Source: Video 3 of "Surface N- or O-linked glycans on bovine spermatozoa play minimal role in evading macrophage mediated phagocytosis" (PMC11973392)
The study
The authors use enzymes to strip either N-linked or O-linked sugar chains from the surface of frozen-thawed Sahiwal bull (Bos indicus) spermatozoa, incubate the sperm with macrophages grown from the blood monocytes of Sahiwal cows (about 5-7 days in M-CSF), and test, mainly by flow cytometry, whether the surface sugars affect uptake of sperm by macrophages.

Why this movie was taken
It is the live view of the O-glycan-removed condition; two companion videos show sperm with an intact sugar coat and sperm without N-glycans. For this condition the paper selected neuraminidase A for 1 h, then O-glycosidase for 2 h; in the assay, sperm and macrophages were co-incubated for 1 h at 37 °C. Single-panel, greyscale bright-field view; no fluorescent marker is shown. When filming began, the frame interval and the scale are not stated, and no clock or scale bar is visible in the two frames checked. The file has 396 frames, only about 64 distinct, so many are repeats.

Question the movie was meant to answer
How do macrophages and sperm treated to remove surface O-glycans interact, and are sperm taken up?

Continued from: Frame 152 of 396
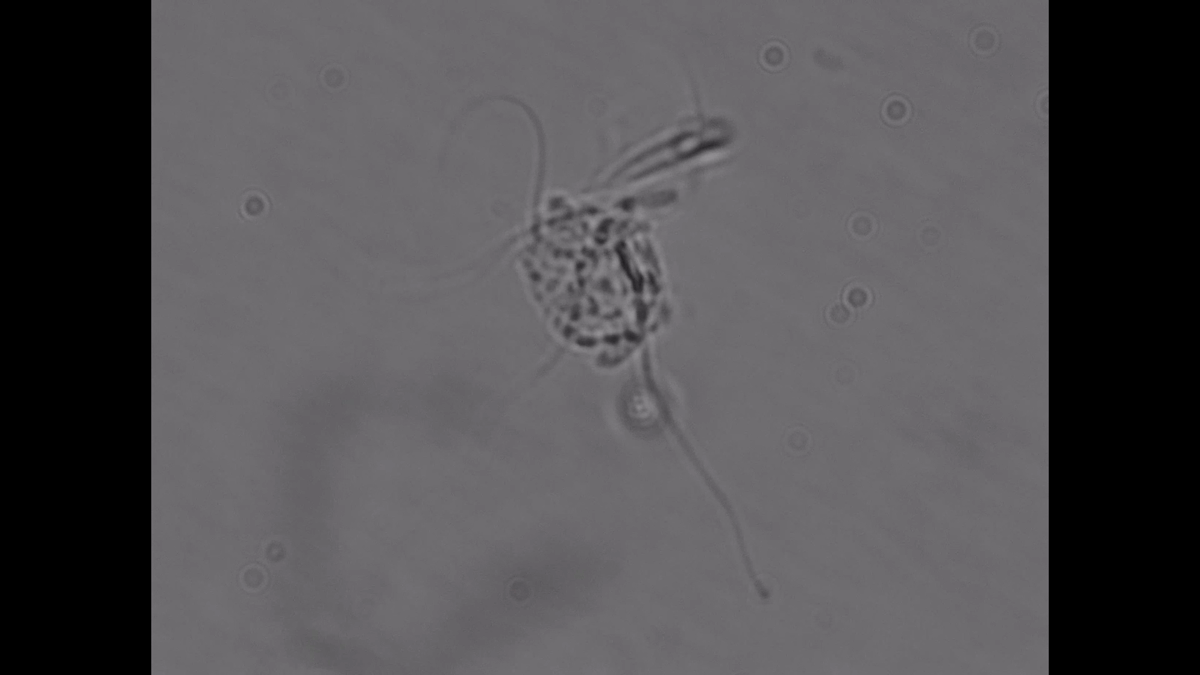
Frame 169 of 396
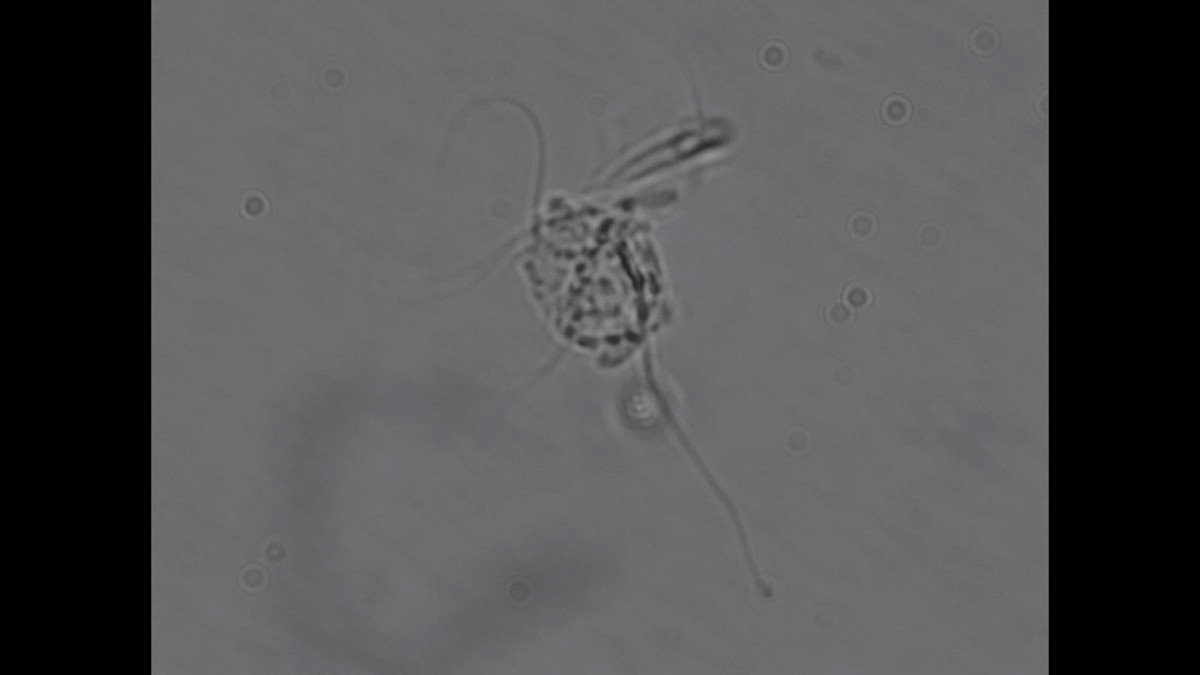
The macrophage keeps shuffling its granules while its grip on the sperm stays unchanged. Granules thin out again in the half facing away from the dark rod, and those nearer the middle gather around a small rounded area. The paler patch that had partly filled has therefore reopened, which fits granules moving in and out of that region better than a steadily enlarging phagosome. The rounded area could be nucleus, a vacuole or a chance arrangement of vesicles; bright-field cannot tell these apart, and no sperm is seen entering it.

The complex swings most of the way back to where it stood before the free sperm passed, carrying the long strand and its knobbed tip without shortening. The sperm head at the upper margin and the outermost group hold their places. Attachment is stable and springy, with no visible step toward uptake.

The distant blurred body follows nearly the same short arc as the one seen early in the movie and leaves by the same edge. Two similar passes suggest one sperm swimming in circles, a pattern that simple drift would not readily produce. If so, some enzyme-treated sperm remain motile.

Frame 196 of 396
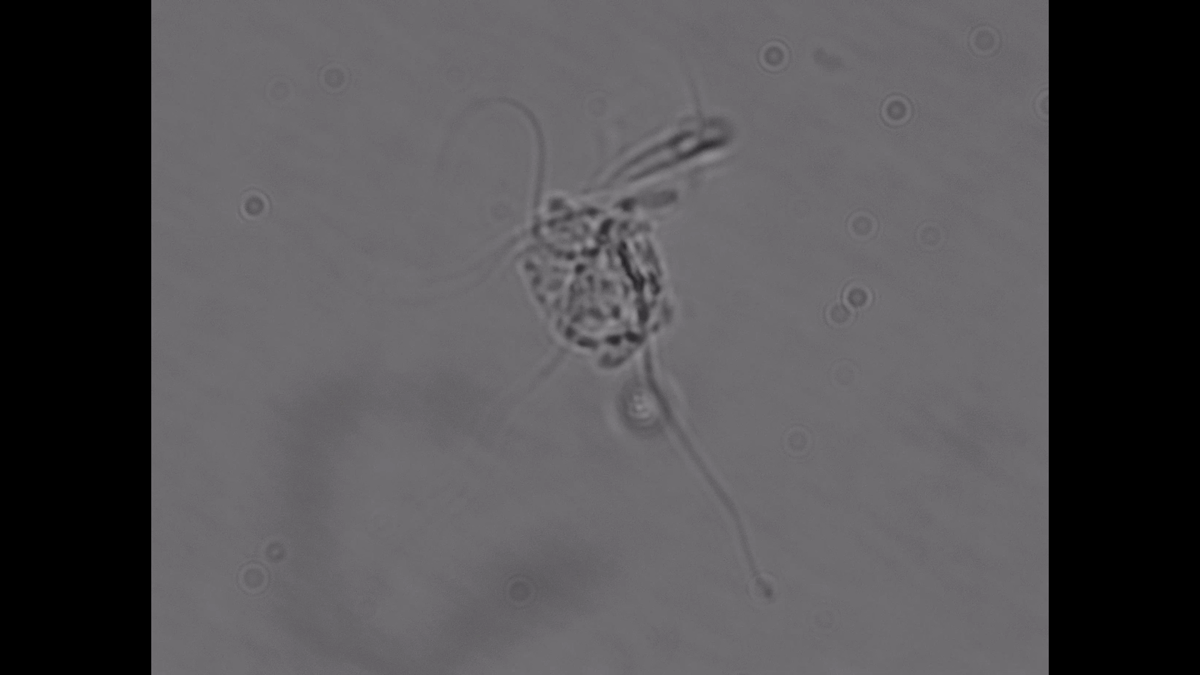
The macrophage keeps its vesicles moving but brings none of the bound sperm visibly inward. Dark granules that had ringed a small rounded area in the middle of the cell lose that arrangement and give way to finer, less distinct texture, mostly midway through the interval. Rim granules and the dark rod stay sharp, so vesicles moving or changing depth explain this better than a whole-cell focus shift. The rounded area's short life favours a passing arrangement of vesicles over a nucleus or stable vacuole.

On the side of the cell between the flank flagella and the long strand, another thin process gradually shows more of its length. It is probably a held sperm's tail tilting into the focal plane, although a fine macrophage process cannot be excluded. The lower flank curve also becomes clearer again, consistent with its earlier fading being a tilt rather than loss or uptake. The long strand keeps its length and its knobbed tip barely shifts. Binding persists; engulfment remains unproven.

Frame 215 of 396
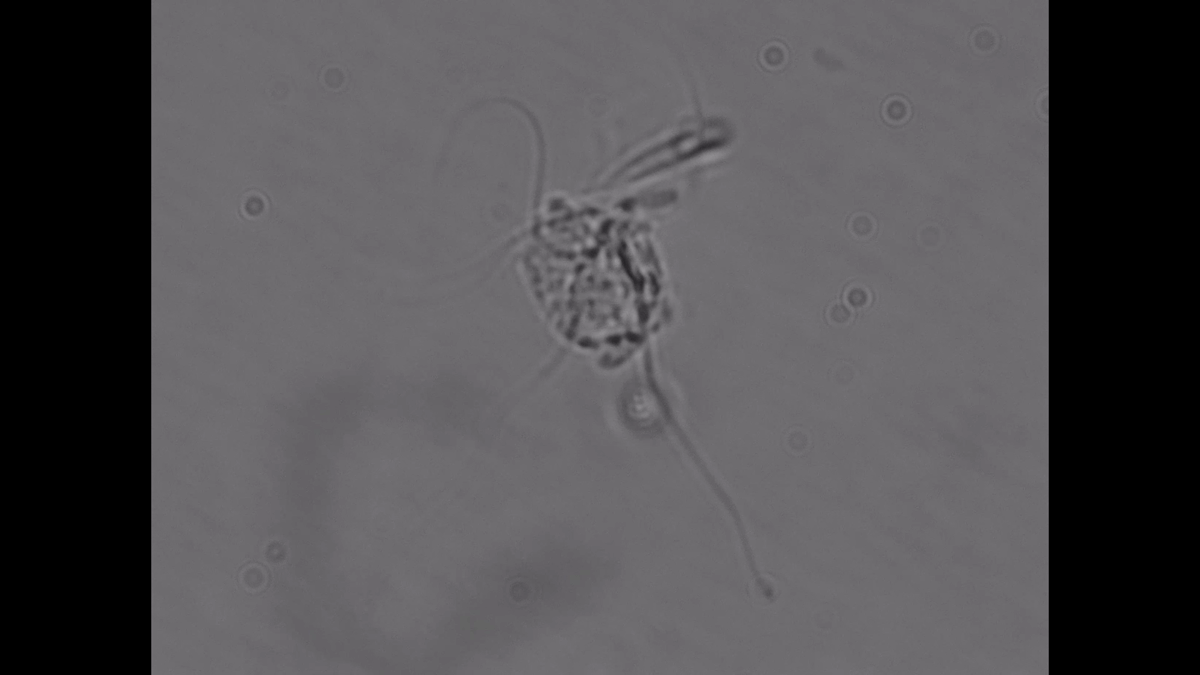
The macrophage holds the same sperm in place, and none of them moves inward. Several tails now show more of their outer length together: the flank curves, the end of the arch and the thin process on the side between the flank and the long strand. Such a shared change fits a slight tilt of the cell or a small focus shift better than separate flagellar beats. The thin process can now be followed faintly for several sperm-head lengths without widening or branching, which strengthens its reading as a held sperm's tail rather than a macrophage process.

Granules along the flank-side rim and in the middle of the macrophage become finer and less distinct, while the dark rod stays in place. Vesicle movement probably continues, but the possible focus change makes this weaker evidence of it than before. The long strand and its knobbed tip stay where they were, within the precision of the images, so the strand is neither pulled in nor let out. Uptake remains unproven.

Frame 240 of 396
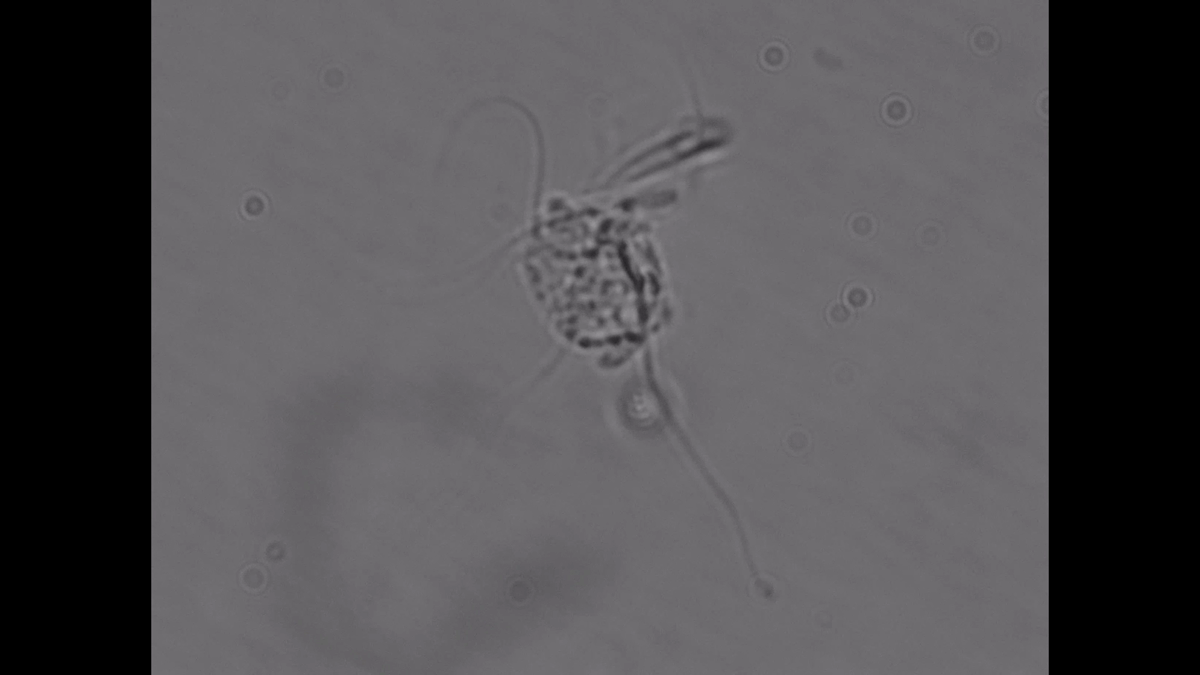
The macrophage keeps rearranging its vesicles while holding the bound sperm at unchanged distances. Granules in the middle of the cell and toward the flank resolve into coarser, separate dark spots, mainly midway through the interval. The rod and the row of rim granules near the strand barely change, so local vesicle movement contributes, although a slight change of depth could sharpen some granules too. A small pale gap beside the lower end of the dark rod, faintly present earlier, remains visible. It is too small and ill-defined to call a phagosome.

The thin process between the flank and the long strand shows slightly less of its outer length while its base remains attached. This supports the earlier view that its fuller appearance came from tilt or focus, not growth of a macrophage process. The long strand keeps its length and its tip stays in place, so there is no reeling in. Attachment persists, with no visible advance toward engulfment.

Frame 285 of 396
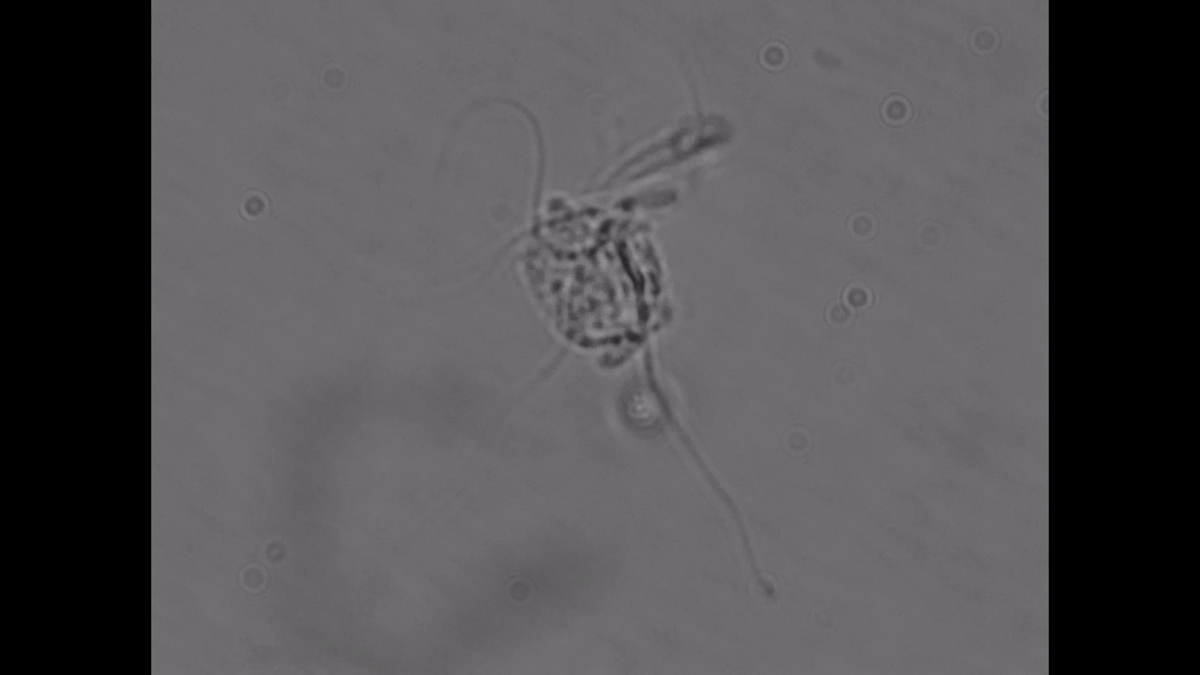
The macrophage continues to sort its vesicles while the bound sperm stay at the same distance. Dark granules just inside the upper margin form a nearly continuous arc, already partly assembled before, beneath an oval area about as long as a bull sperm head. The oval was faintly present from the start, so its border has become clearer rather than a new compartment having formed. It could be the nucleus, a vacuole or a sperm head lying flat, and no sperm was seen entering it.

The small pale gap beside the lower end of the dark rod becomes slightly paler and persists. Vesicles clearing that area would explain this; a space around an engulfed sperm is possible, but no closed boundary is visible and the rod does not move.

The outermost group blurs, sharpens and partly blurs again, so it still rocks or tilts on a flexible attachment. The long strand keeps its length and place.

Far from the cell, the blurred body makes a third pass on nearly the same arc and in the same direction, about as long after the second as the second followed the first. Such regular returns are best explained by one sperm circling under its own beat. Motile sperm are therefore present, yet this one does not come within reach of the macrophage. Uptake remains unproven.

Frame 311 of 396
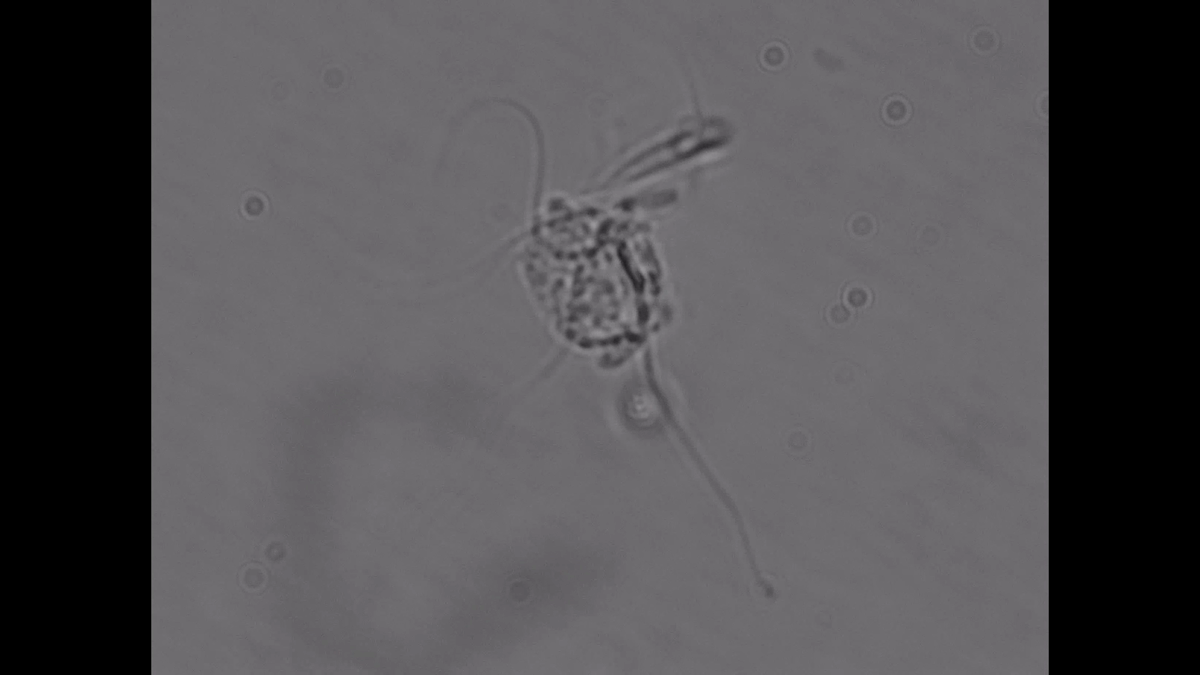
The macrophage keeps its vesicles moving without drawing any bound sperm inward. Granules in its middle blend into a finer texture while the dark rod and the granules at the strand end stay sharp, so local vesicle movement still explains this better than a whole-cell focus change, though small depth shifts may contribute. The pale gap beside the rod's lower end stays open to the cell interior, its edge changing as granules shift. It has not closed around the rod as a sealed phagosome would.

The oval area beneath the upper margin, with its arc of granules, keeps its size and place. This persistence makes a chance arrangement of vesicles less likely, but nucleus, vacuole and flat-lying sperm head all remain possible.

The outermost sperm group tilts back into sharper focus, showing its paired profiles clearly, so it still rocks on a flexible attachment. The long strand keeps its length. Binding persists; uptake remains unproven.

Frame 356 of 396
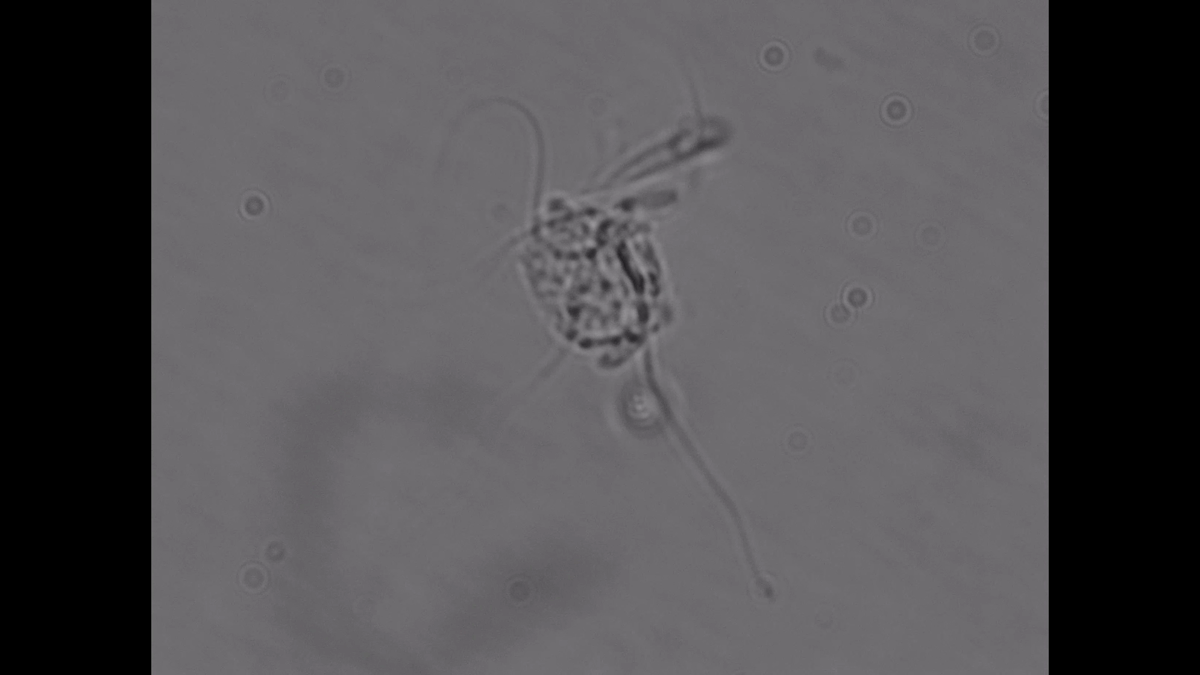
The macrophage goes on shifting its vesicles while the sperm it holds stay at the same distance. Granules in its middle gradually separate from a fine texture into coarser dark spots with small pale spaces between them, while the dark rod, the strand-end granules and the oval beneath the upper margin keep their places. These spaces have no lasting border, so they fit gaps between moving vesicles better than phagosomes, although small depth changes may contribute.

The held tails change only at the end of the interval. The flank curves lose most of their visible outer length and the outermost group blurs, while the far end of the arch becomes slightly clearer. A uniform focus shift would not readily do all three, so the tails are probably tilting separately or the macrophage is rocking slightly. Their bases stay held, so this fading does not show uptake. The long strand and its knobbed tip stay in place. Binding persists; engulfment remains unproven.

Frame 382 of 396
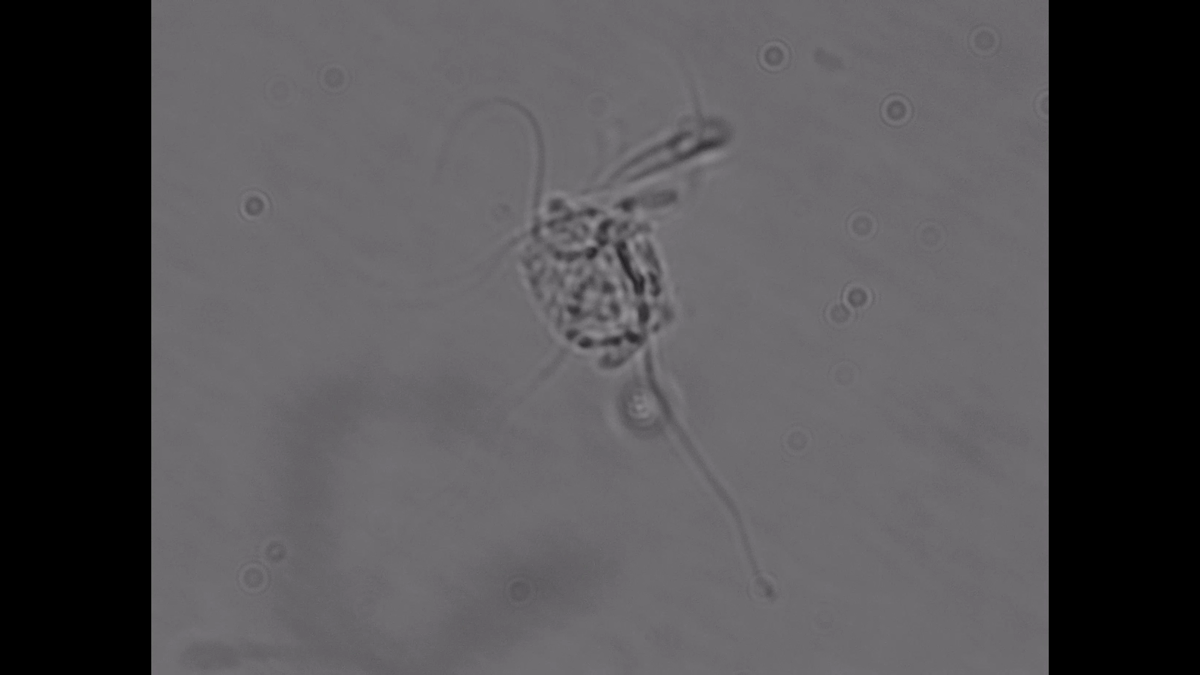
The macrophage keeps its sperm bound at the surface and draws none of them visibly inward. The two flank tails, whose outer lengths had nearly vanished, reappear as shallow curves, mostly at the end of the interval. Their return confirms that they had tilted out of view rather than been taken up. The arch stays clear meanwhile, so these tails probably tilt separately, through passive flexing or a weak bend, while their bases stay held.

Far from the cell, a free sperm crosses again and is now clear enough to show its form: a thick head leads and a thin tail trails behind. It is on a similar arc, and at a similar spacing, to the three earlier passes, slightly closer in than before. One sperm swimming in circles is the best explanation, so some treated sperm still beat, in contrast to the nearly still ones on the macrophage. It stays well out of reach, so it does not test whether this cell would bind it.

Inside the macrophage, coarse granules in the middle regroup into a loose cluster nearer the strand end, and finer texture replaces them toward the flank. The dark rod, the rim granules and the oval with its arc stay put, which favours local movement over a whole-cell focus shift.

Lasting attachment is well supported; ingestion has not been seen, and one cell cannot show what O-glycan removal changed.

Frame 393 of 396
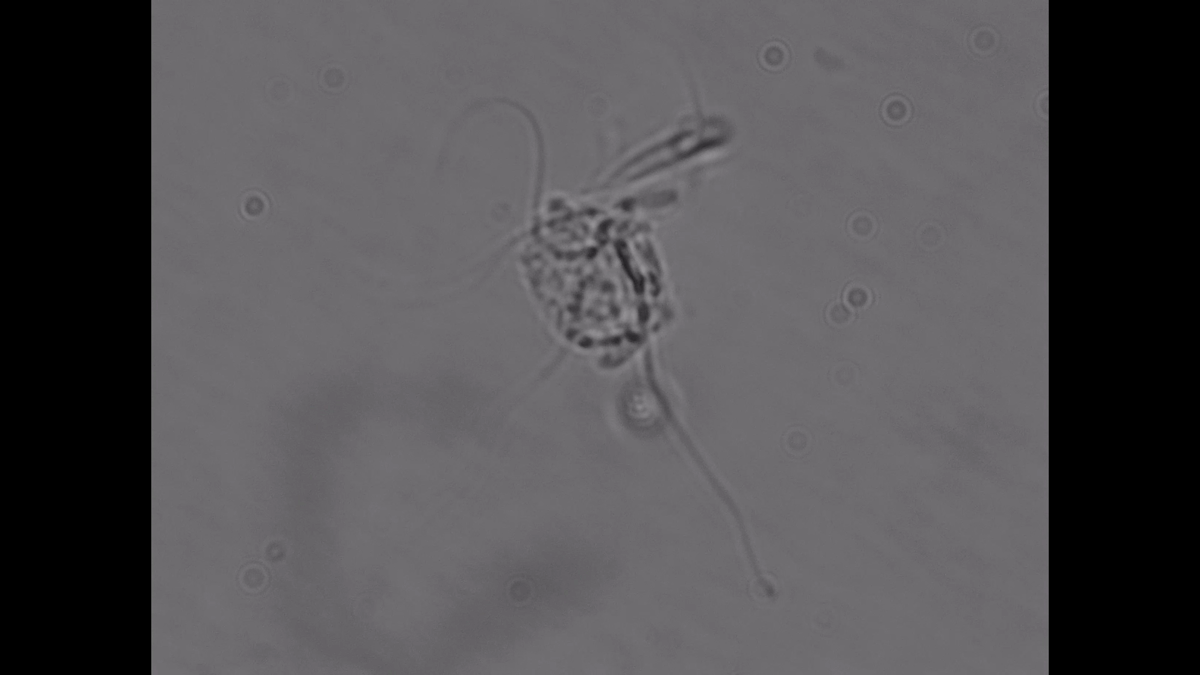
The macrophage ends the movie still holding its sperm at the surface, with no further step toward ingestion. The arch, the sperm head at the upper margin, the outermost group and the long strand with its knobbed tip all keep their places. The flank tails stay visible as shallow curves, and the thin process between them and the strand shows faintly more of its length. Small tilts of free tails with held bases explain this. The distant circling sperm leaves the field by its usual edge.

Granules in the middle of the cell settle into a loose ring around a paler spot, with finer texture toward the flank. A similar ring dispersed earlier, so this is probably another passing arrangement of vesicles. The dark rod and the oval with its arc do not change.

Across the movie, sperm treated to remove O-glycans stay bound to a macrophage with moving granules, while free treated sperm swim by. The rod may already have been partly engulfed before filming, but bright-field cannot establish that, and no uptake was seen during it.

